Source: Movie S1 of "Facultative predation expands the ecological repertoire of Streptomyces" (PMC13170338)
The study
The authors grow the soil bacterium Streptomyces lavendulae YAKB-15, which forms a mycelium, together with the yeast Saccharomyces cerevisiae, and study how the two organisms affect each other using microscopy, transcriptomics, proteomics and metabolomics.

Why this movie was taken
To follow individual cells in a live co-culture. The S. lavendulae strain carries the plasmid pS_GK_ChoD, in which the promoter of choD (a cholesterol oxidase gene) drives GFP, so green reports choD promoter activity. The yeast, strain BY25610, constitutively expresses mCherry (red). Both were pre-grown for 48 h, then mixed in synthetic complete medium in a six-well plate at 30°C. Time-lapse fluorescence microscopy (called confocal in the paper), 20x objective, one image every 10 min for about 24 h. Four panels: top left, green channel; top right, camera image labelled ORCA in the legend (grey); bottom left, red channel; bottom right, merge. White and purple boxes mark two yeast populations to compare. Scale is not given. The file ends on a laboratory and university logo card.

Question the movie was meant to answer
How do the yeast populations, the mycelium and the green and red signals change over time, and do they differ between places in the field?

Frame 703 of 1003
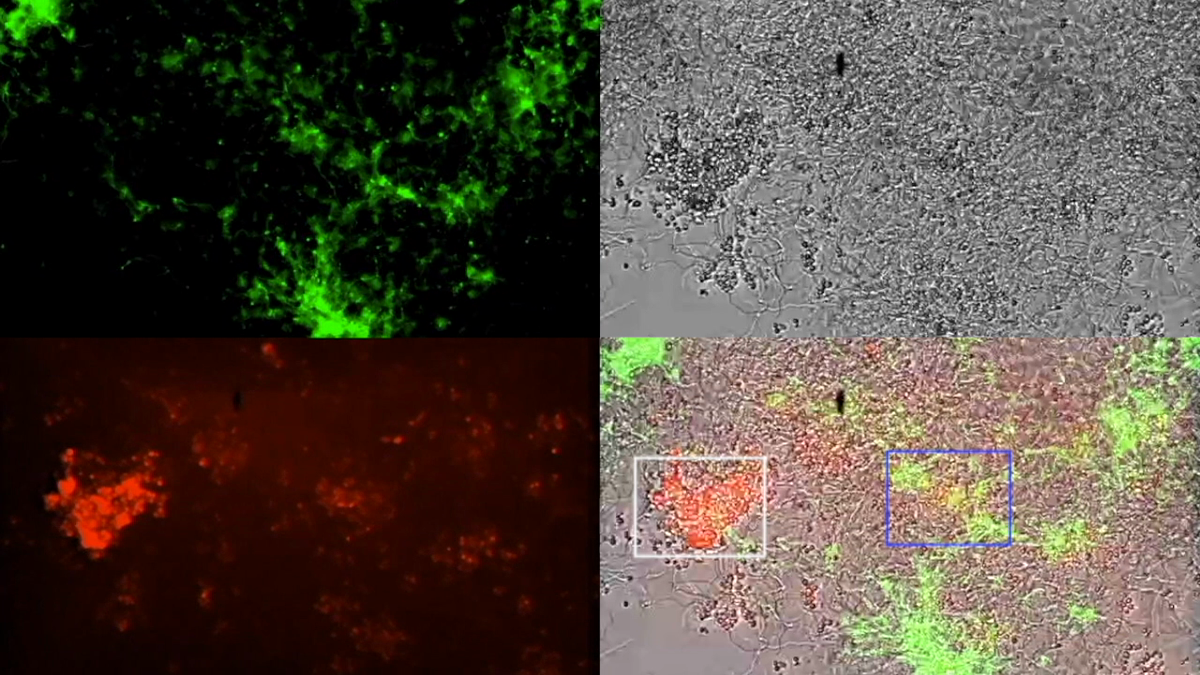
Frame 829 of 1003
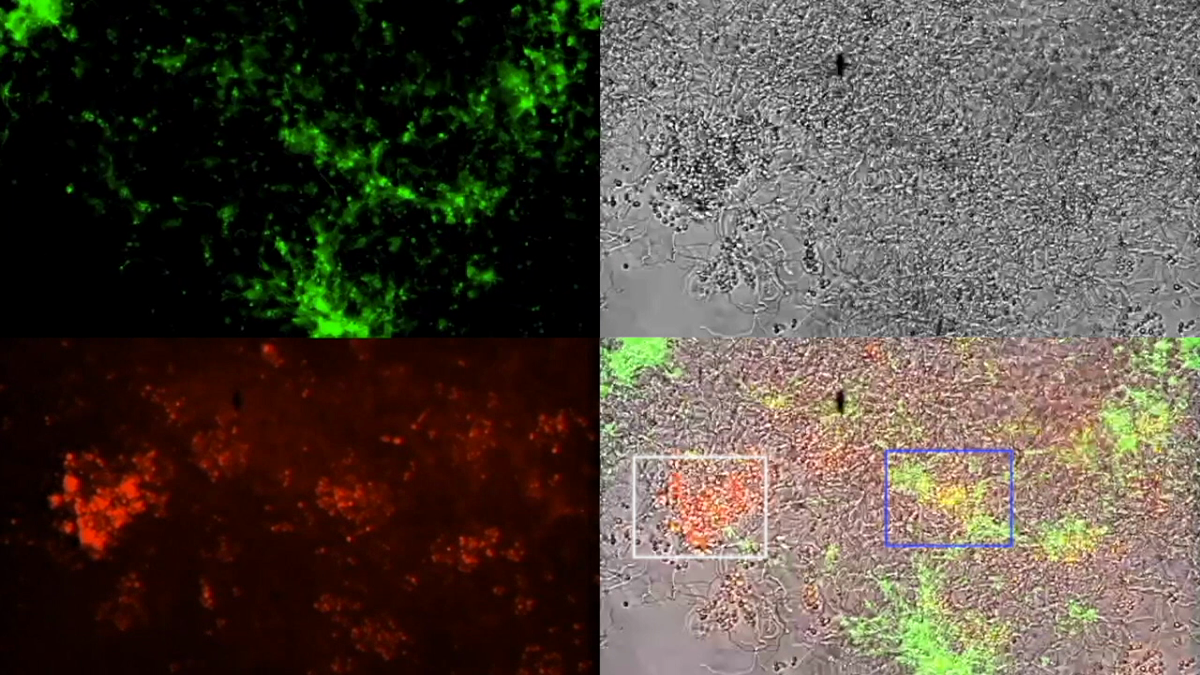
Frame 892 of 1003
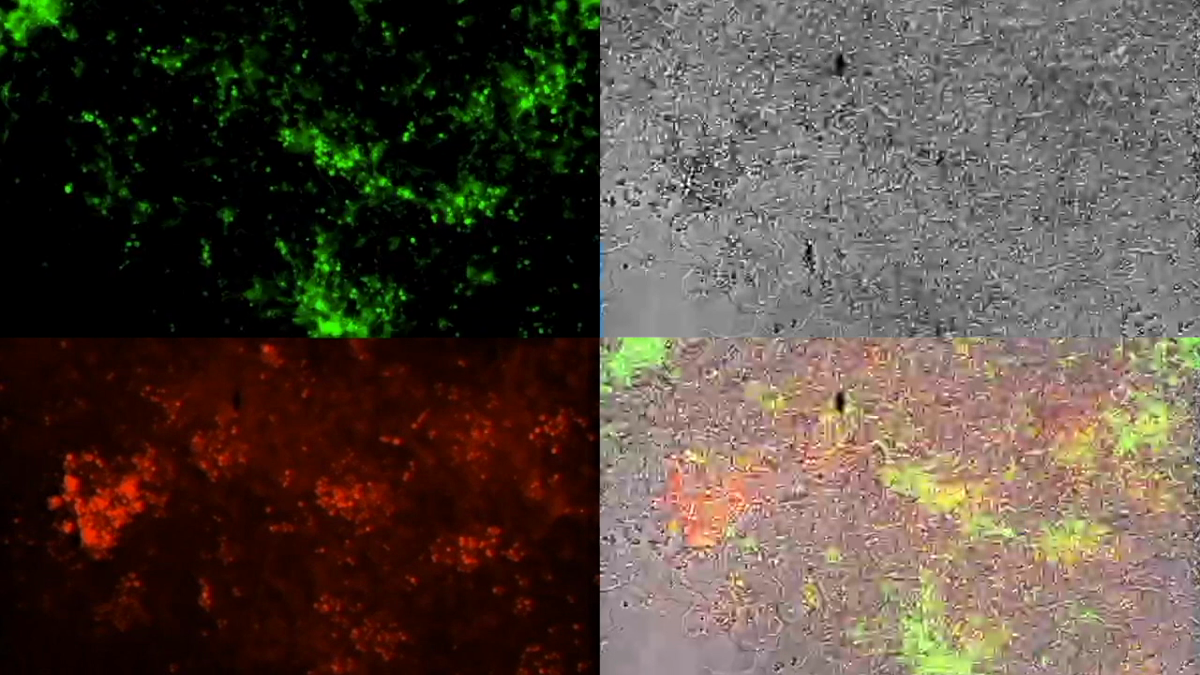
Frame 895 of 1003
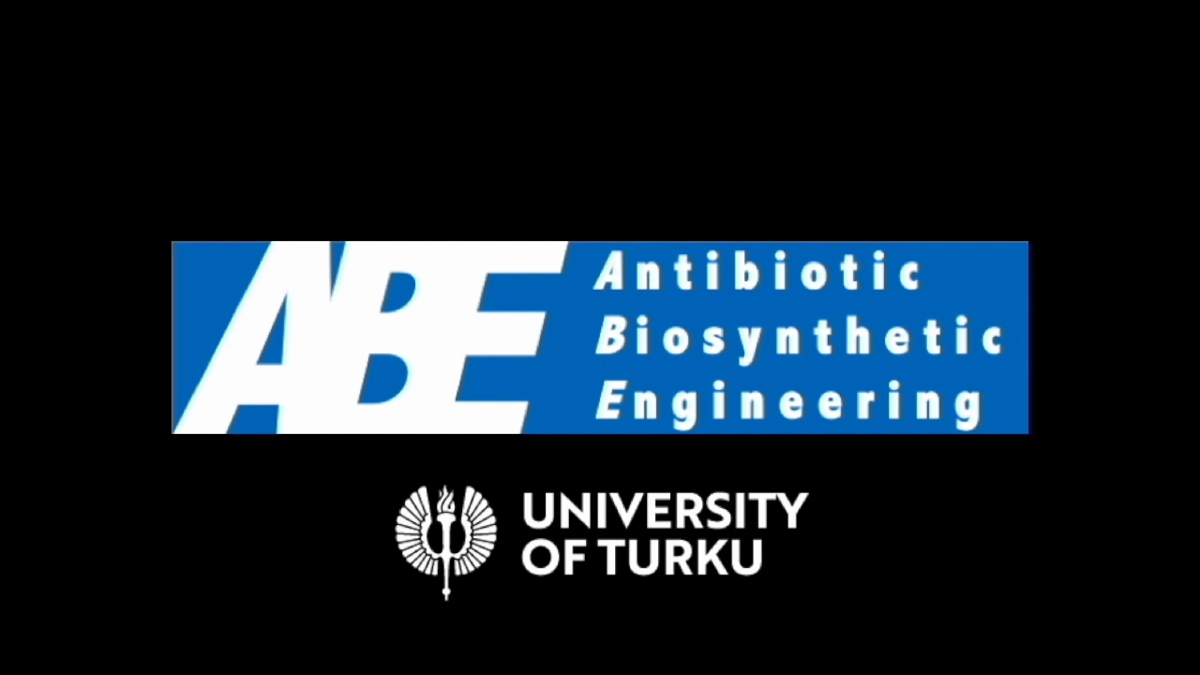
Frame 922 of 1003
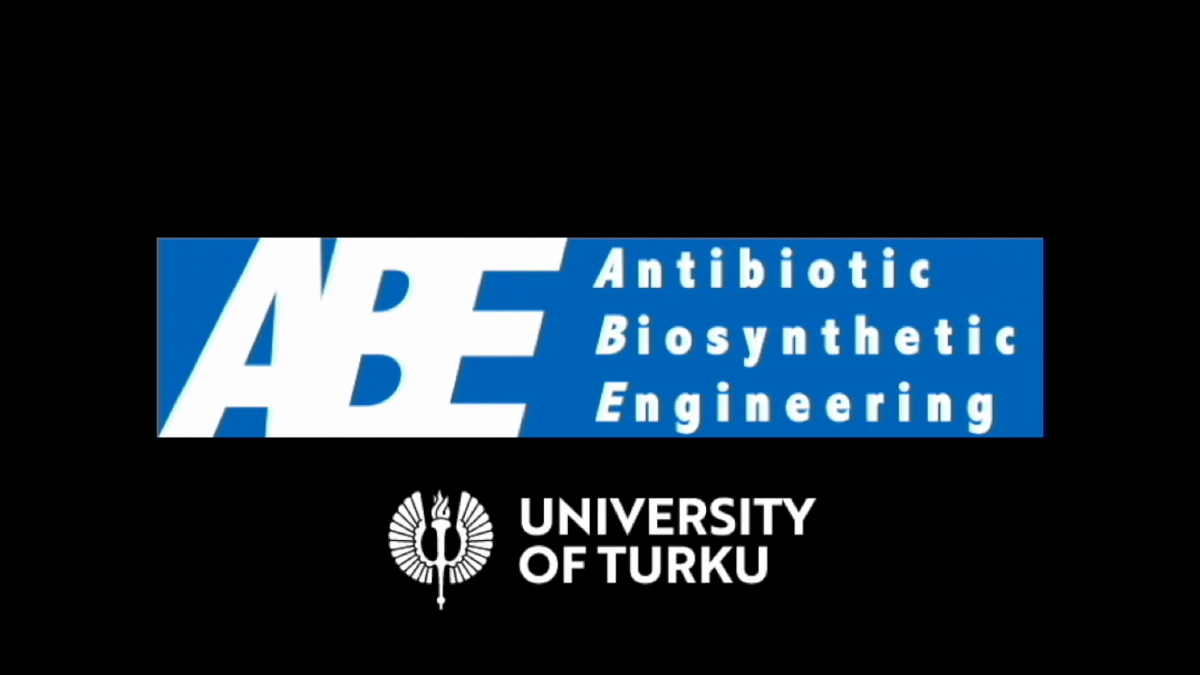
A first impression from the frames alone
Dimmed yeast brighten again in both fluorescence channels late in the co-culture. Seen: clusters that had lost mCherry regain mCherry-channel signal over several hours, and round yeast-sized spots appear in the GFP channel at the same time. The brightest white-boxed yeast show little GFP-channel signal, so mCherry bleed-through does not explain it. Inference: autofluorescence of damaged yeast, uptake or binding of a fluorescent Streptomyces metabolite, or adsorption of released GFP. If generally true, late GFP-channel signal in such co-cultures would partly report yeast state rather than choD activity.

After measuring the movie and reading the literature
Some killed yeast regain red and green light
In a Streptomyces–yeast co-culture, about a quarter to a third of yeast positions that had lost their red label brighten again in both the red and the green channel, so late green light in this movie is not only the bacterium's reporter gene.

Untested first: no unlabelled yeast, GFP-free strain, axenic film, death stain or spectrum is available, so the cause of the light is not shown, and all counts come from one field.

Yeast embedded in Streptomyces mycelium lose mCherry, which the authors read as predation. The first reader saw dimmed yeast brighten again in both channels. I confirm this for a subset. Among yeast positions chosen by their early red, 123 of 131 outside the white box lost more than half of their red contrast; 40 of these 123 later gained both red and green, against 12 of 400 positions that never held yeast. Other starting times and a stricter window give 17-26%, controls at most 3%. Most dimmed yeast did not gain both.

The close-up Movie S2, the same field at better quality, shows that the light sits on round yeast going red, dark, orange, yellow. In one column red went 145, 47, 111 and green 0, 0, 94. Scaling, bleed-through and refocusing do not account for it. The red return begins earlier than stated, near frames 500-600.

Several measurements narrow the claim. Red haze rises across the field, at 199 of 300 never-yeast sites, so only local contrast is informative. The white box is not free of the effect: 4 of 22 dimmed positions gained both, and seven new green yeast there had not lost red in a lasting way. Mean green in the cluster below the purple box fell. So prior loss of mCherry is not shown to be required.

I favour damaged yeast gaining autofluorescence or binding a fluorescent culture product (~65%). A single non-dividing, initially dark pair that lit up argues against resumed mCherry synthesis, but equal yeast counts at day 1 in the paper mean that many yeast may be alive. Released GFP could supply the green and released mCherry the red. Green onset unrelated to time of red loss (34 yeast) is only a hint of a shared trigger.

The paper plots the change without discussing it: Fig 1B's R RFP rises after about 800 min, and Fig 1A's last panel has yellow spots. Its text assigns GFP to Streptomyces at 1,000 min, mostly before the green yeast; whole-box green in the last hours of this movie partly includes yeast.

The nearest paper opened is PMC6092379: hypochlorite-stressed S. cerevisiae gain green autofluorescence. What is left as new is the loss-then-gain course, red before green, in a bacterial co-culture. It is a new case of a known kind, and a caution for reading late reporter signal.

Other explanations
1) GFP released and taken up by yeast ghosts, or GFP hyphae in or on them: ~25% as main cause of the green. For: mycelial green dims late (165 to 112); SEM shows holed yeast; control sites also gain green (29/400). Against: strong GFP does not appear in red (top-left clump), so red needs another cause.
2) Released mCherry re-bound by yeast: ~20% for the red. For: red haze rises at 199 of 300 never-yeast sites. Cannot give green.
3) Focus change: ~5% as main cause. Against: column integral, nearly constant sharpness. Slight late green sharpening means a minor share is possible.
4) Scaling or compression: ~3%. Against: white-box contrast flat and S2 agrees. Data are 8-bit and clipped.
5) Live yeast regaining mCherry: ~7%. Against: the single dark pair; viability unmeasured. The paper's CFU at day 1 is equal in both cultures, so not all yeast are dead: this counts for the rival.
6) mCherry bleed into green: rejected as general cause; column green 0 at red 145; 35 of 42 white-box red peaks outside the new-green class, their median green contrast zero.

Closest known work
Nearest: PMC6092379 (opened): hypochlorite-treated S. cerevisiae gain green autofluorescence (488/525). Same: damaged yeast gain green. Differs and left as new: a bacterial co-culture instead of a chemical, imaging of positions over time, loss of mCherry then gain in red and later green, in a counted subset.
PMC13170338 (source, opened).
PMC12634738 (opened): mCherry-Trichoderma with Streptomyces; bulk signals, lysis releasing mCherry, possible porphyrins.
PMC12282290 (opened): punctate green/yellow autofluorescence in Streptomyces itself.
PMC10969471 (opened): red/orange Candida autofluorescence at 405 nm.
PMC6694107 (opened): ChoD background.
PMC7221974 (not opened; abstract): oxidation products as red fluorophores.

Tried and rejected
Rejected: display scaling, bleed in either direction, chance overlap, refocusing as main cause. Counting by plain red intensity was dropped because never-yeast sites rise too (199/300); local contrast replaced it. My earlier use of spots chosen at the film's end was biased and is replaced by spots chosen early. White box: final green does not follow final red (rho 0.12, p 0.46); green went with LESS earlier red drop (rho 0.36, p 0.02), against 'dimming first'. First onset estimate was late-biased and replaced. Ten searches found no report of predator-killed yeast regaining fluorescence.

